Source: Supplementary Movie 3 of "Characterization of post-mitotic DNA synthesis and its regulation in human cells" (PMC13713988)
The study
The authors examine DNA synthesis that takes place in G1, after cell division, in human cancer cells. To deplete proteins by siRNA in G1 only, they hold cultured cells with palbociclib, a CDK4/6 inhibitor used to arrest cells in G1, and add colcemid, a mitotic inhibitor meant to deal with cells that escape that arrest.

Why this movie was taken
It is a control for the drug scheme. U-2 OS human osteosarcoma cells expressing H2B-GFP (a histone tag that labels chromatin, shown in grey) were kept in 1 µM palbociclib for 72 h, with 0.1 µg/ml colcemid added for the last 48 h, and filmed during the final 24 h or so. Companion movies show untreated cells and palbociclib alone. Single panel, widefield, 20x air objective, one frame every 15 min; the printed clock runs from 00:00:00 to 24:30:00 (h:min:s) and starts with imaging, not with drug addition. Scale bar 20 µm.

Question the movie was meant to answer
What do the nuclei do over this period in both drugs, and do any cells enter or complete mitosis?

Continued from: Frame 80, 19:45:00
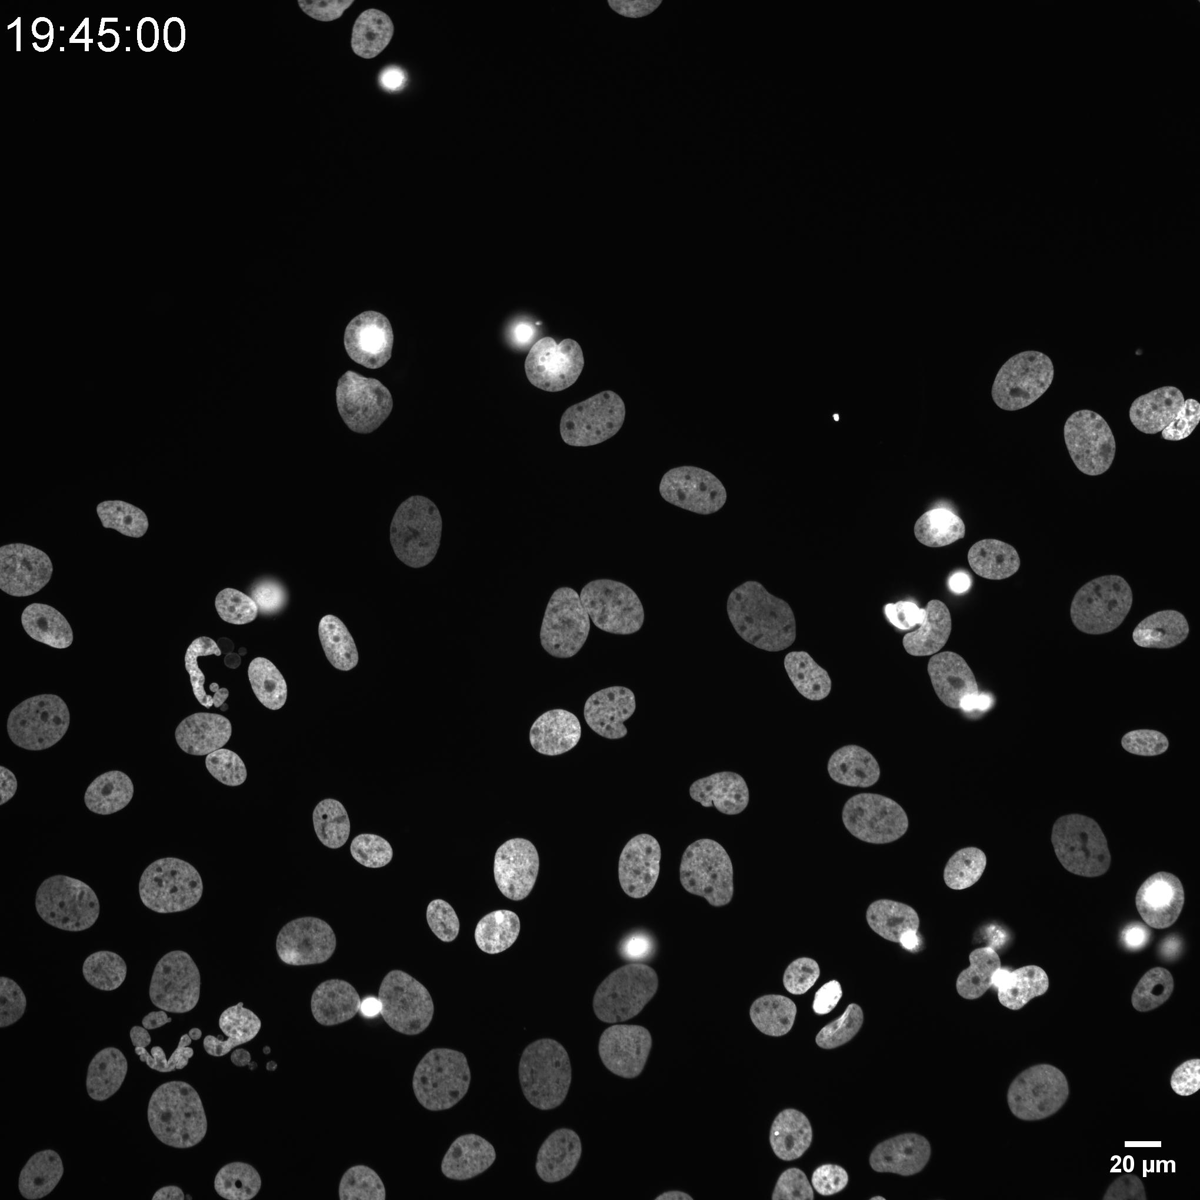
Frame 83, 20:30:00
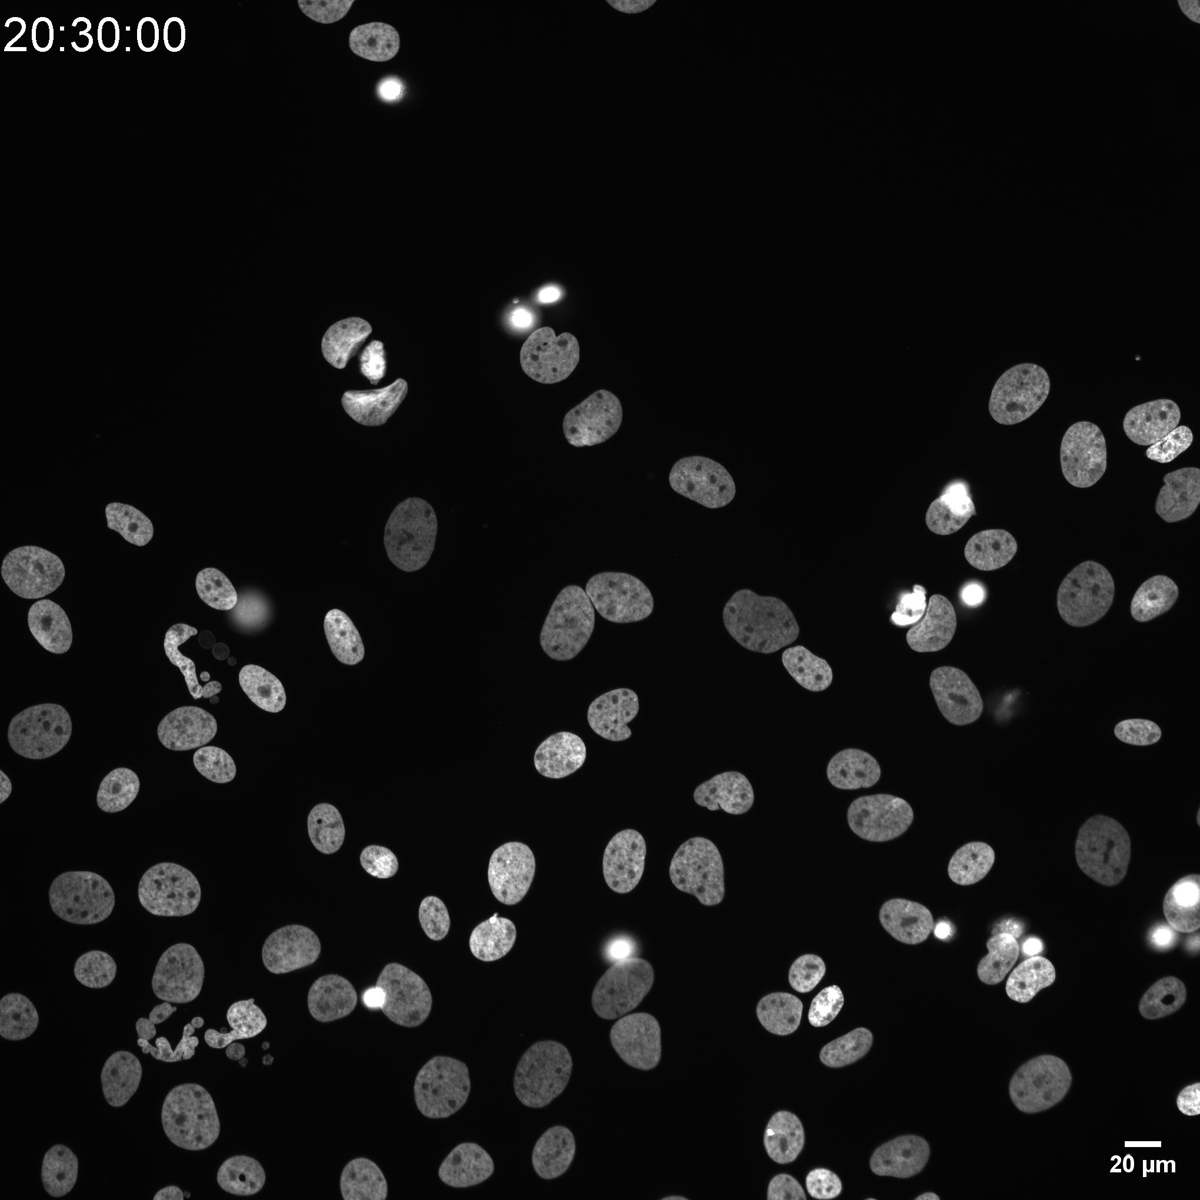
The second escapee may now be leaving its long mitotic arrest, about 13 h 45 min after entry. Its condensed chromatin lengthens by 20:15, then comes into focus at 20:30 as one small, dimmer, mottled body wedged between two neighbours whose nuclei curve around it. A cell re-flattening after slippage could press on them like this, but so could a contracting, dying one, and its dimming partly reflects sharper focus. Either way, it has not divided.

At lower right, the probable first escapee is ahead of it: its small bright oval broadens by 20:15 into a textured, dimmer nucleus as its bean-shaped neighbour straightens. That is undivided slippage about 17 h after entry, since a pyknotic corpse would not swell and regain texture.

Beside a central-right nucleus, a twin-lobed bright body loses one bright part by 20:00 and becomes a faint smear by 20:30, probably a corpse disintegrating or lifting away. The notched upper-central nucleus keeps its texture after a bright body slides off. The third escapee's C-shaped nucleus unbends and stays decondensed, supporting slippage further. No attached nucleus enters mitosis.

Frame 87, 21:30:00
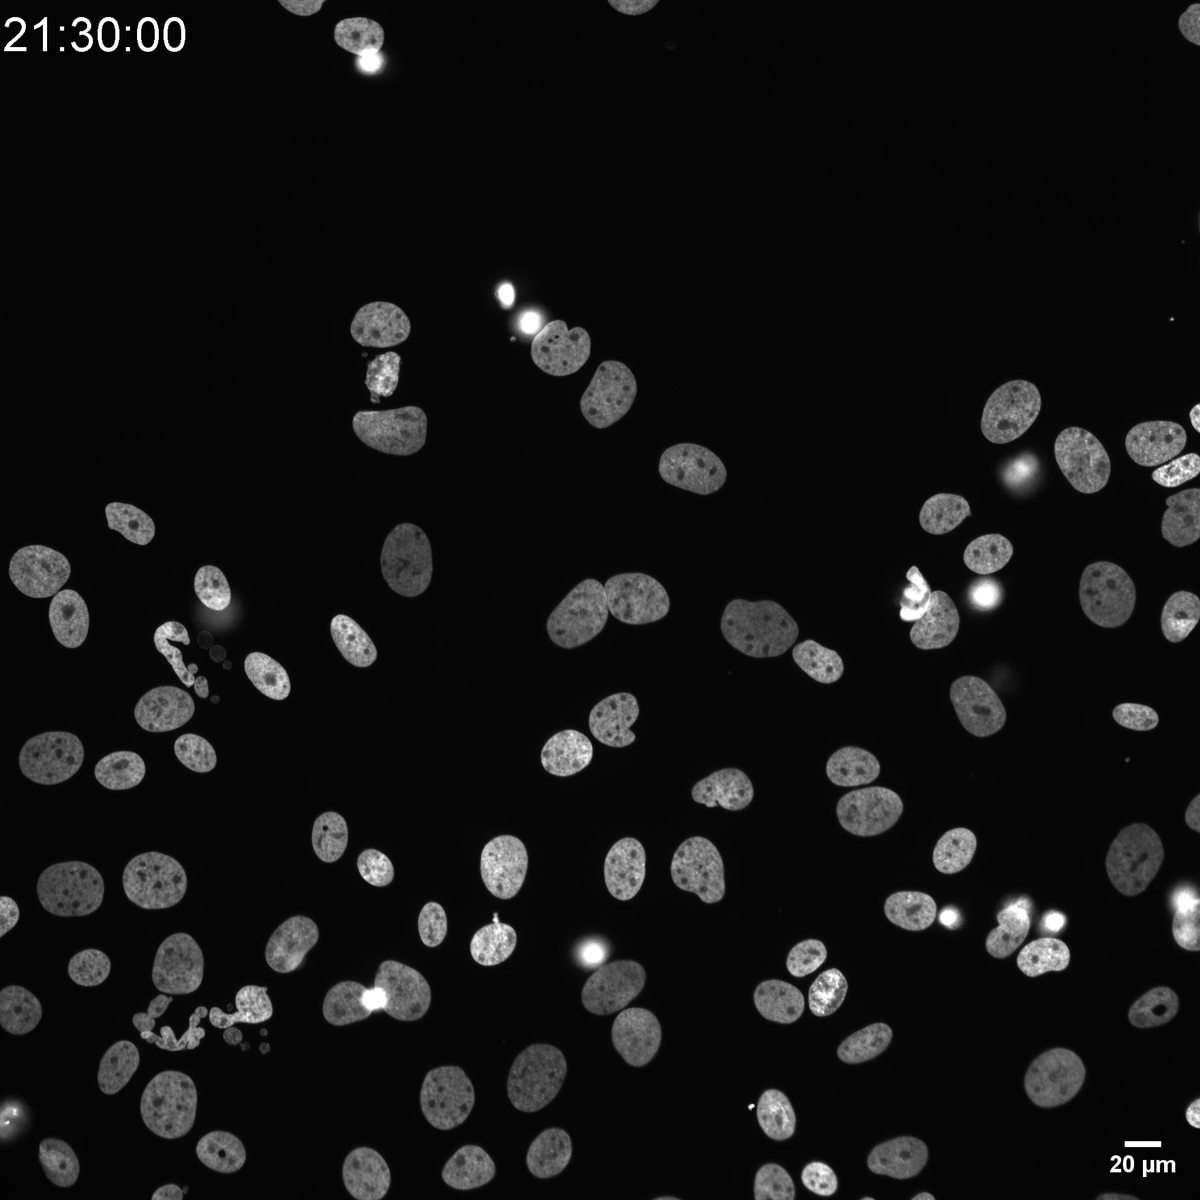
The second escapee now looks more like a cell that has slipped out of mitosis, about 14 h 45 min after entry. Its compact chromatin broadens and dims over the hour into an in-focus, mottled, ragged-edged nucleus with tiny satellites at its ends. The neighbours' nuclei relax from crescents toward smoother outlines as they move apart, so the cell is probably flattening and pressing on them less. No sister sets separated, so any exit was undivided and would leave replicated DNA in one misshapen nucleus; slow death is still possible.

The bright body over an upper central-right nucleus is gone by 20:45, leaving that nucleus with ordinary texture. A blurred body about 40 µm away is probably the same loose, rounded cell or corpse. The jagged central-right mass elongates but stays very bright, showing no sustained decondensation.

At lower right, the probable first escapee's new nucleus is coarsely speckled. Coming just after long condensation, this fits chromosomes still loosening rather than a new prophase. No attached nucleus visibly enters mitosis, and the micronucleated groups persist.

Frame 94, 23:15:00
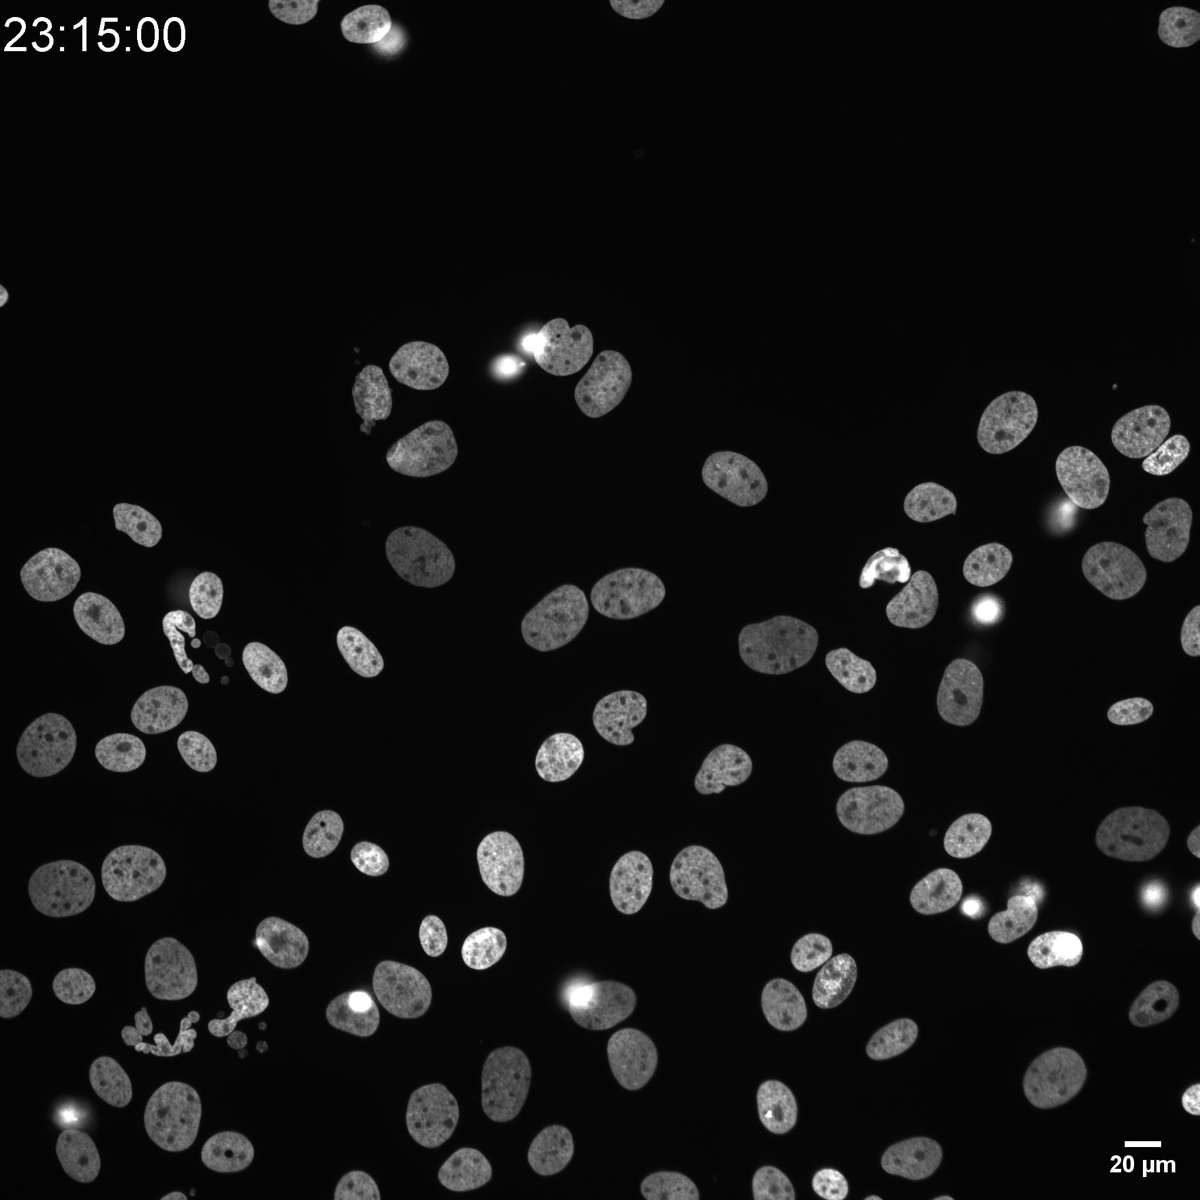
The second escapee has now almost certainly slipped out of mitosis without dividing, about 16 h 30 min after entry. Its ragged chromatin swells and dims over this interval into an oval nucleus with interphase texture and small satellites at its lower end. A dying cell would be expected to shrink and brighten instead. Known slippage works by cyclin B1 breakdown that lets chromosomes decondense without anaphase (PMC3006339), so this cell probably keeps its replicated DNA in one nucleus with a few micronuclei.

At lower right, the probable first escapee's speckled nucleus enlarges and its speckles soften, completing the same undivided return to interphase form. Nearby, one nucleus appears to brighten sharply, but a bright body is sliding over it.

The jagged central-right mass opens into an arch yet stays very bright, so its fate is unresolved. The other micronucleated cells persist. No attached nucleus enters mitosis and none divides, so palbociclib holds most cells.

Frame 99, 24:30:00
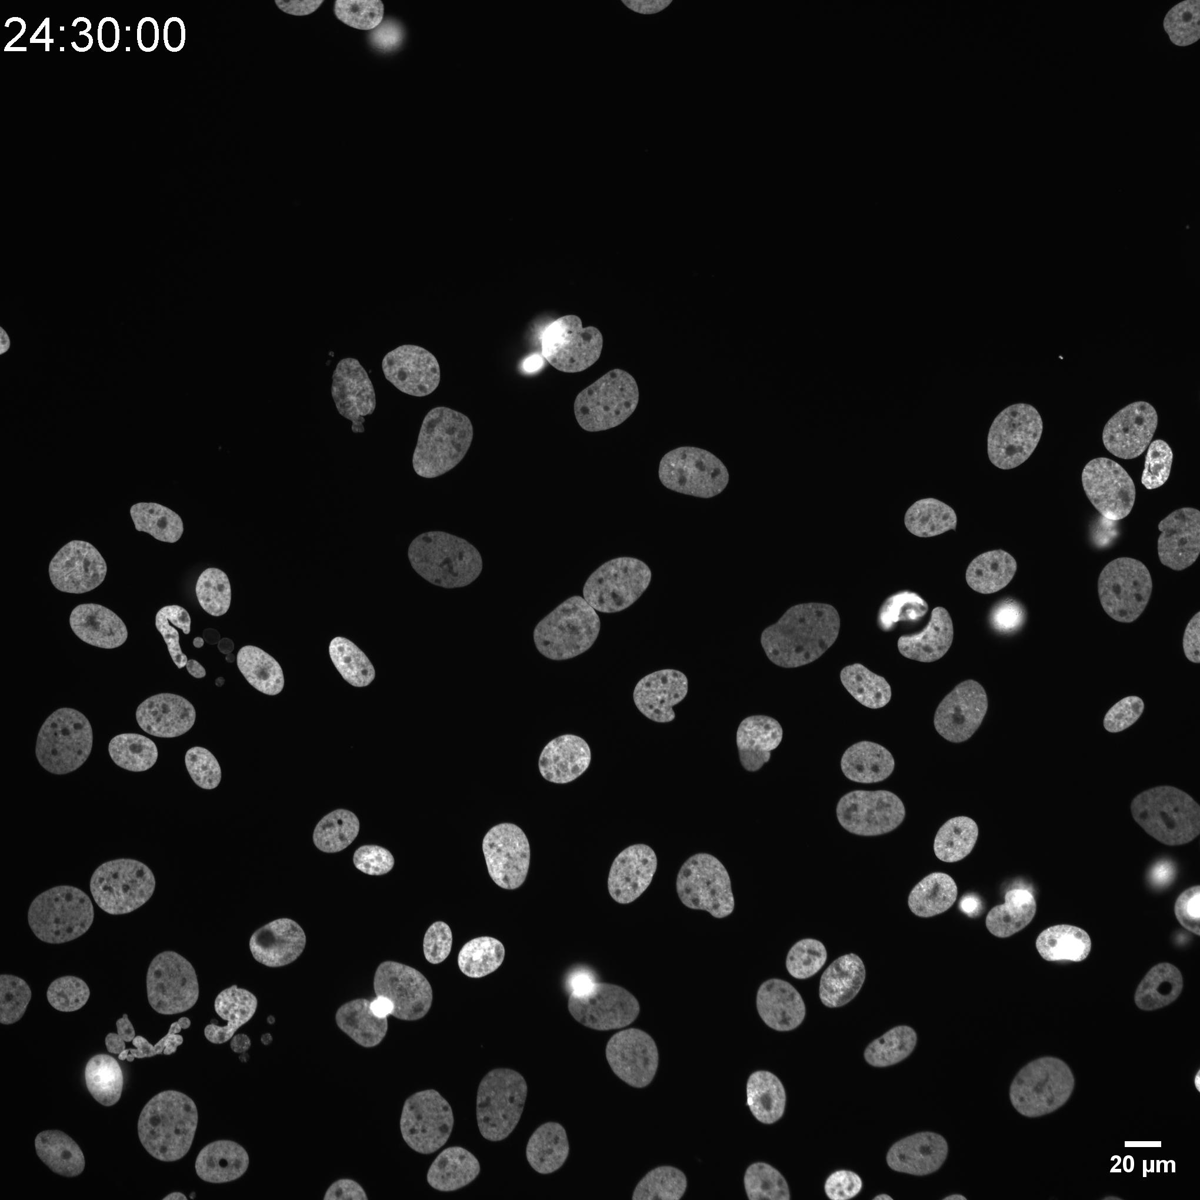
The two-drug block ends the film without a recognisable division, and no attached nucleus enters mitosis in these last 75 minutes. Palbociclib has kept most cells in interphase. I count four visible escapes, and colcemid let none of them divide. The second escapee's nucleus stays oval and textured and keeps its satellites, the third keeps its bent nucleus with micronuclei, and the probable first keeps a single oval nucleus, so three of the four have most likely slipped undivided. A few interphase cells here therefore probably carry replicated DNA and micronuclei rather than being true G1 cells. The fourth escapee, in the lower centre, is still a compact mass about 9 h 45 min after entry.

The arched central-right chromatin curls into a partial ring while its neighbour's nucleus bends around it, suggesting local pressure; its fate stays unresolved. One central nucleus develops a sharply bounded dim lobe by 24:30, perhaps a fold or a herniation of thinner chromatin. At lower left, one nucleus brightens only as a loose body slides over it, while another gains a large dark gap, possibly merged nucleoli or a dent. The micronucleated groups persist.

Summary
Palbociclib blocks CDK4/6, which should keep Rb active and hold these U-2 OS cells in G1. Colcemid prevents spindle assembly, so a cell that escapes should arrest in mitosis. From 00:00 to 24:30 most cells remained in interphase, crawling and reshaping reversibly with decondensed H2B-GFP chromatin. Four visibly escaped: their nuclei condensed by about 03:15, 06:45, 08:15 and 14:45, and none divided.

Three of the four most likely slipped back to interphase undivided. The third slipped first, after about 6 h: its chromatin was stretched into two unequal parts (09:15 to 10:15), came back together by 11:30, and re-formed at 14:30 as a C-shaped nucleus with micronuclei. The second stayed condensed until about 20:15 and re-formed one nucleus with small satellites by 23:15. The first, followed with less certainty through several overlaps, settled as one speckled nucleus by 20:15, about 17 h after entry. The fourth stayed condensed to the end, about 9 h 45 min. Two cells already rounded at the start also opened into micronuclei, at far right and lower left, by about 07:30; the far-right one broke into specks by 18:30, probably by apoptosis. Many loose bright bodies were probably dead or rounded cells; some may be older arrests.

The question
Most nuclei stay in interphase throughout (compare 00:00, 14:15 and 24:30). A few cells do enter mitosis (03:15, 06:45, 08:15, 14:45), and I saw none complete it by dividing. They do leave it, however, by undivided slippage (14:30, 20:15, 20:30 to 23:15). In the palbociclib-only companion movie an escaped cell goes from a chromosome clump at 13:00 to two sister sets at 13:15 and two lobed daughter nuclei by 13:45, so colcemid is what stops leaked cells dividing here. Compact bright bodies also look far commoner with both drugs than in either companion field, as expected if colcemid traps or kills leaked cells.

Limits: H2B-GFP cannot separate G1 from G2, the loose bright bodies are ambiguous, cells crossing the field edge make counts approximate, and each condition is one field.

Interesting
1. Slipped cells persist in interphase form, probably with replicated DNA. Even a few could contaminate a supposed G1 population and affect DNA-synthesis measurements, and a count of divisions alone would miss them. I am confident of slippage in the second and third escapees, fairly confident for the first, and less so of DNA content. Test with a FUCCI or PCNA reporter, then DNA content and EdU in the same tracked cells.

2. Timing and fate differ: arrest lasted about 6 to 17 h before slippage, and the far-right micronucleated cell died about 11 h 30 min later while others survived. In other cells slippage and death compete independently during arrest (PMC3006339); afterwards, micronuclear rupture, DNA damage or p53 might decide. Confidence is moderate for apoptosis, low for cause. Test with caspase, NLS and 53BP1 reporters, with and without p53.

3. Interphase nuclei enlarge: the median area of well-separated nuclei rises from about 500 to 655 µm², against about 375 to 420 µm² with palbociclib alone and about 300 to 320 µm² untreated. Dark gaps, probably nucleoli, also look fewer and sharper late. CDK4/6-inhibited cells are known to keep growing in G1 (PMC10912267), but flattening after microtubule loss, undivided cells and a fixed brightness cut-off could contribute. Confidence is moderate for enlargement, low for cause. Test with nuclear volume, DNA content and fibrillarin or NPM1 labelling in all three conditions.

